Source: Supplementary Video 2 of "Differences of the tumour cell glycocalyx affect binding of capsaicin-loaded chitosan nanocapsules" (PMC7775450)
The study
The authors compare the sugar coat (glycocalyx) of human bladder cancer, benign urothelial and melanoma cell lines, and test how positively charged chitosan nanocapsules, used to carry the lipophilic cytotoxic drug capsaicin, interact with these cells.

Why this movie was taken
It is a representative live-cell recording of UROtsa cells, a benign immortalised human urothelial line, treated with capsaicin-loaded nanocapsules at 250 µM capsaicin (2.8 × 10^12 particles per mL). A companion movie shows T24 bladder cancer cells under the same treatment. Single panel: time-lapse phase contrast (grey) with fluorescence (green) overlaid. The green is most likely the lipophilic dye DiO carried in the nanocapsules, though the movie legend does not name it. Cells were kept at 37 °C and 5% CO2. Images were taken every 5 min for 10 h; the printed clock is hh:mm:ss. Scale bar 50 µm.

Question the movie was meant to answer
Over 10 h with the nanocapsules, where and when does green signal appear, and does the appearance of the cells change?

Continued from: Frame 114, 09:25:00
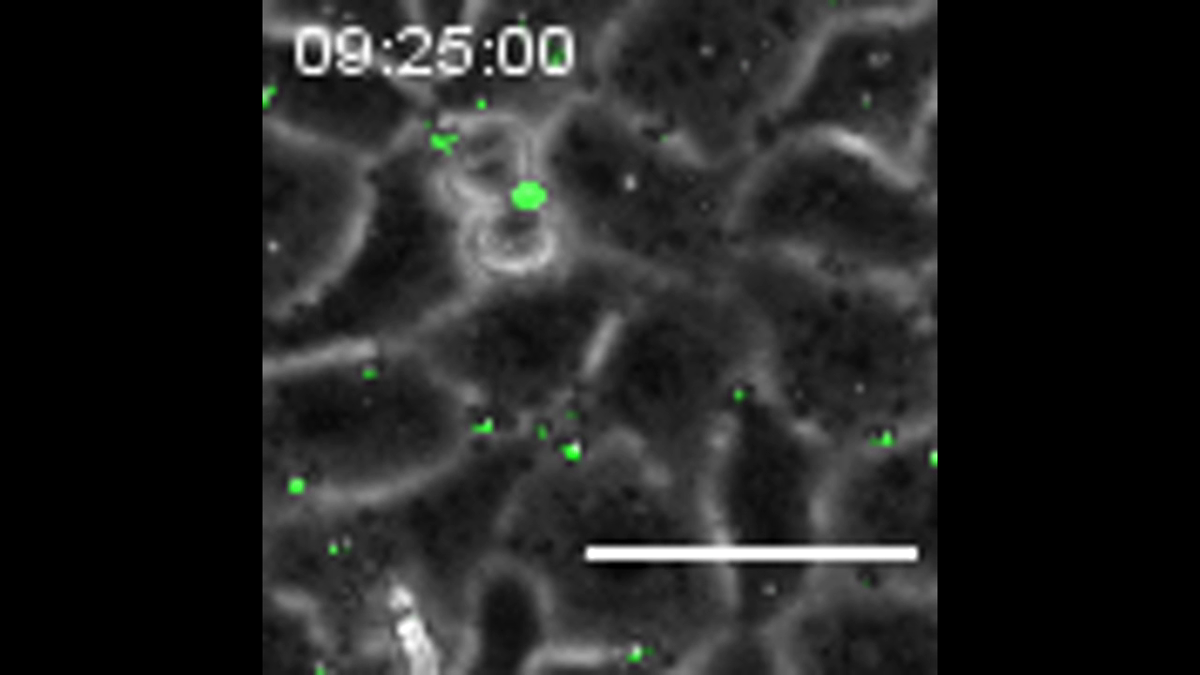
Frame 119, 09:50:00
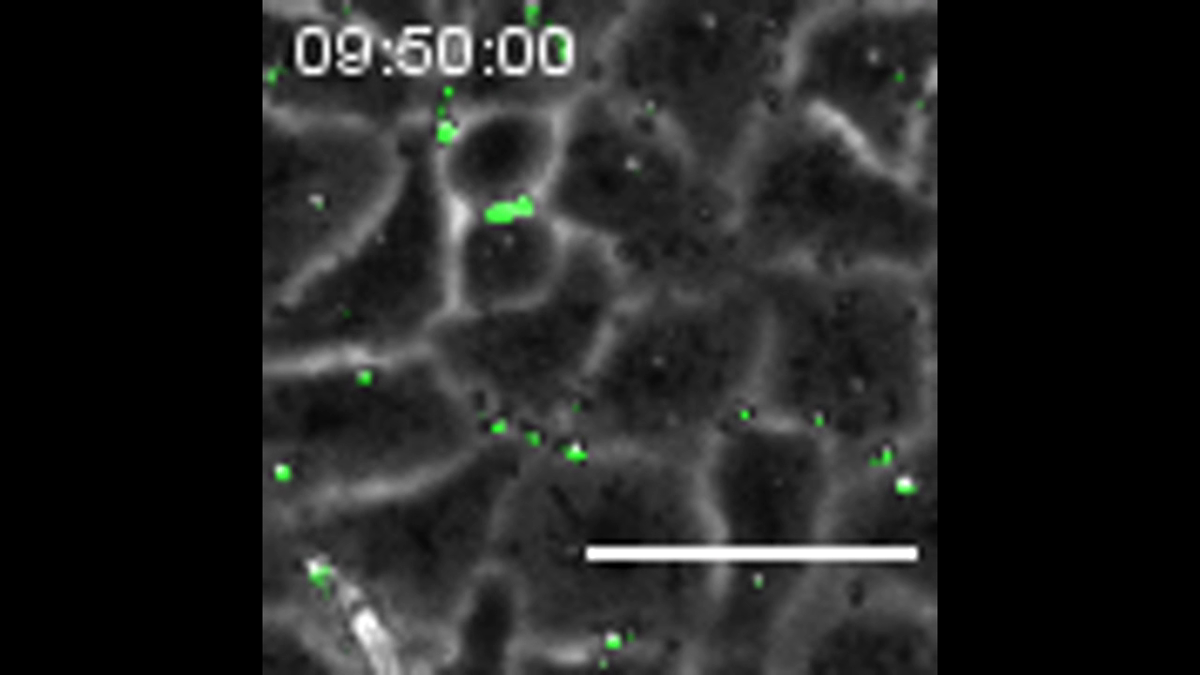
The two UROtsa daughters settle back into the sheet within 25 min of the split, faster than the roughly 45 min taken after the first division, so cells carrying label still rebuild adhesions after more than 9.5 h of treatment. They remain thick-rimmed balls until 09:35. From 09:40 their halos fade, and by 09:50 they are low, angular cells about 15–17 µm wide sharing borders with neighbours, probably through falling cortical tension and renewed cell contacts.

The furrow label flattens from a compact 5 µm spot into a bar about 7 µm long along the daughters' new contact, with little change in its total brightness. Capsules trapped between the two membranes would fit, as would vesicles gathered there: in other mammalian cells, Rab5, an early endosome protein, localises to the cytokinetic bridge (PMC6679584). Abscission is not resolved. The separate junction cluster stays at the upper daughter's corner.

Right of centre, the dark cell's pointed tip becomes a broad, flat top by 09:45, leaving its punctum on the border above, so that label is probably junctional. Label outside the division rises by about a third, with flicker, as several puncta brighten, and no cell visibly detaches.

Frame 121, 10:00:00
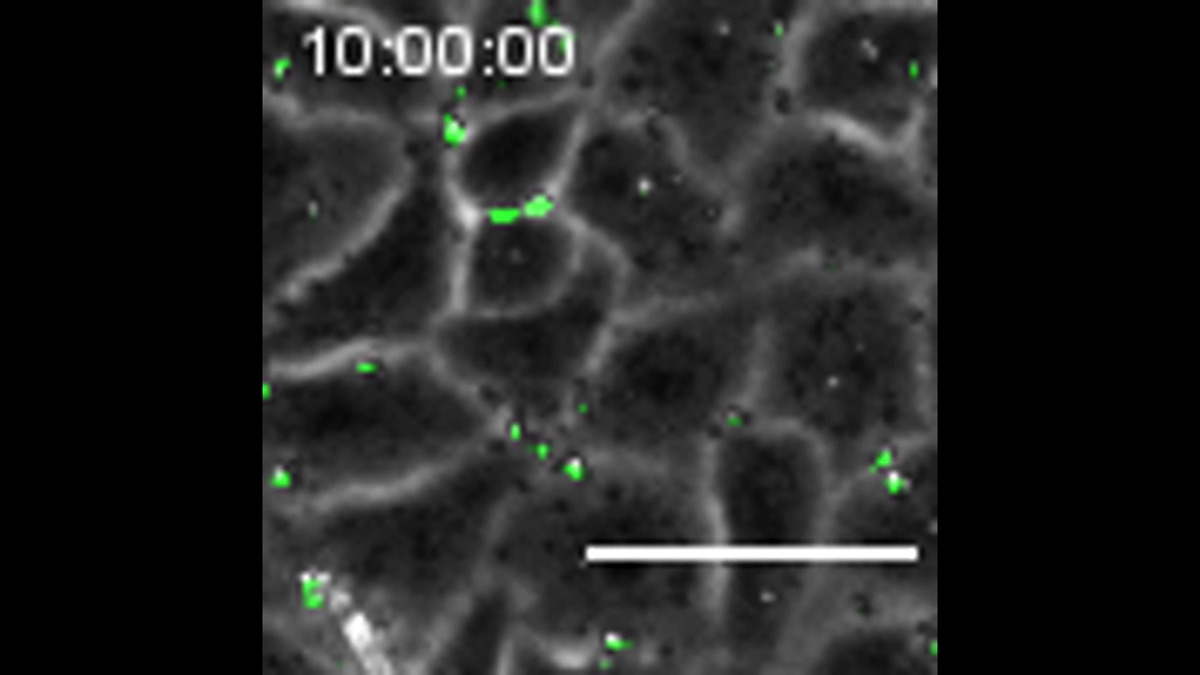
The two UROtsa daughters keep spreading after division, and their capsule label redistributes along the new contact. The upper daughter becomes an angular leaf, widening from about 16 to 20 µm as its upper-right corner extends, while the lower one stays more compact, probably through different traction from its neighbours. The furrow bar thins by 09:55 and is two spots about 1 µm apart by 10:00. Capsules bound between the membranes could be drawn apart as the contact lengthens, or vesicles could separate into the two cells; midbody abscission is not resolved.

Neighbours still remodel: at upper right, a V-shaped cell lifts its lower corner about 4 µm by 10:00 as the cell below domes upward.

About 25 puncta are now detectable and their summed brightness is the highest of the recording, so accumulation has not stopped. Over 10 h, label appears from 02:30 as discrete, often junctional spots without diffuse staining. The sheet stays attached and cells divide, so no general toxicity is visible. Internalisation remains unproven, and subtler capsaicin effects cannot be excluded without untreated cells.

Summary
UROtsa cells form an epithelial sheet that stays joined while its members move, divide and exchange neighbours. Their negatively charged glycocalyx should attract the cationic chitosan capsules, which could remain on the surface or enter by endocytosis. One cell, already granular at time zero, rounded by 00:10 and broke up; its remains probably persisted at the field edge for hours. Its death cannot be pinned on capsaicin. Another cell divided by 00:20, its daughters respread by about 01:05, and the visible daughter carried label by 03:10.

Label first appeared at 02:30 as isolated puncta. It rose to about ten by 03:55 and 18 by 05:55. After that the number of spots grew slowly, to about 25 at 10:00, but their summed brightness roughly tripled, so established sites kept gaining label. Many puncta lay at or near borders. One phase-bright granule, labelled from 03:40, stayed with the same cell for nearly 5 h, reached its border at 08:25 and gained label there. That cell rounded around 09:00 and split at 09:25; its daughters were spreading by 09:50, with label along their new contact at 10:00. Neighbours kept rearranging, probably through coupled retraction and lamellipodial spreading.

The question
The movie answers this partly. Label is undetectable from 00:00 to 02:25, appears as sparse puncta at 02:30, is established by 05:20 and is strongest at 10:00. It lies over cells, at junctions and, from 09:25, between daughters; no diffuse membrane stain is visible. The late onset is probably a detection limit, because nothing below a display cut-off is shown, and in the authors' third movie capsules at twice this dose outline T24 cells within about 2 min. Cells change shape and two divide, but the sheet shows no general rounding, blebbing or detachment. Nucleoli become harder to see from about 02:00, possibly through defocus. In the companion movie, T24 cells also divide under treatment and end with somewhat more spots, about 40; one small field each cannot establish a difference. The movie cannot separate surface binding from internalisation, intact capsules from released dye, or capsaicin effects from normal behaviour, because it has no membrane marker, depth information or untreated control. It also cannot measure viability.

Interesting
First, label held by one cell ended at its division plane: rim label tripled in brightness as the furrow formed at 09:25, became a bar by 09:50 and two spots at 10:00. Cortical flow may concentrate capsules there, closing membranes may trap them, or endosomes may gather there; Rab5 localises to the cytokinetic bridge in other mammalian cells (PMC6679584). In a dividing T24 cell in the companion movie, a punctum at one pole stayed at that pole, so starting position may matter more than active gathering. The mechanism is uncertain and rests on one division. Confocal imaging with membrane, myosin and endosome markers would test it.

Second, new sites appear slowly after about 05:55 while existing ones brighten. Continuing capture at adhesive glycocalyx or junctional clefts would do this, as would fusion of loaded endosomes. My confidence is moderate for continued accumulation and low for the cause, since focus and thresholding matter. Sialidase or heparinase treatment, a dose series and surface-dye quenching would help.

Third, nucleoli fade from view while neighbour exchange continues. Fading could mean nucleolar stress, thicker cells or simply defocus, which I think likeliest. Fibrillarin staining and z-stacks, with untreated, empty-capsule and free-capsaicin controls, would separate these and show whether capsaicin alters motility.

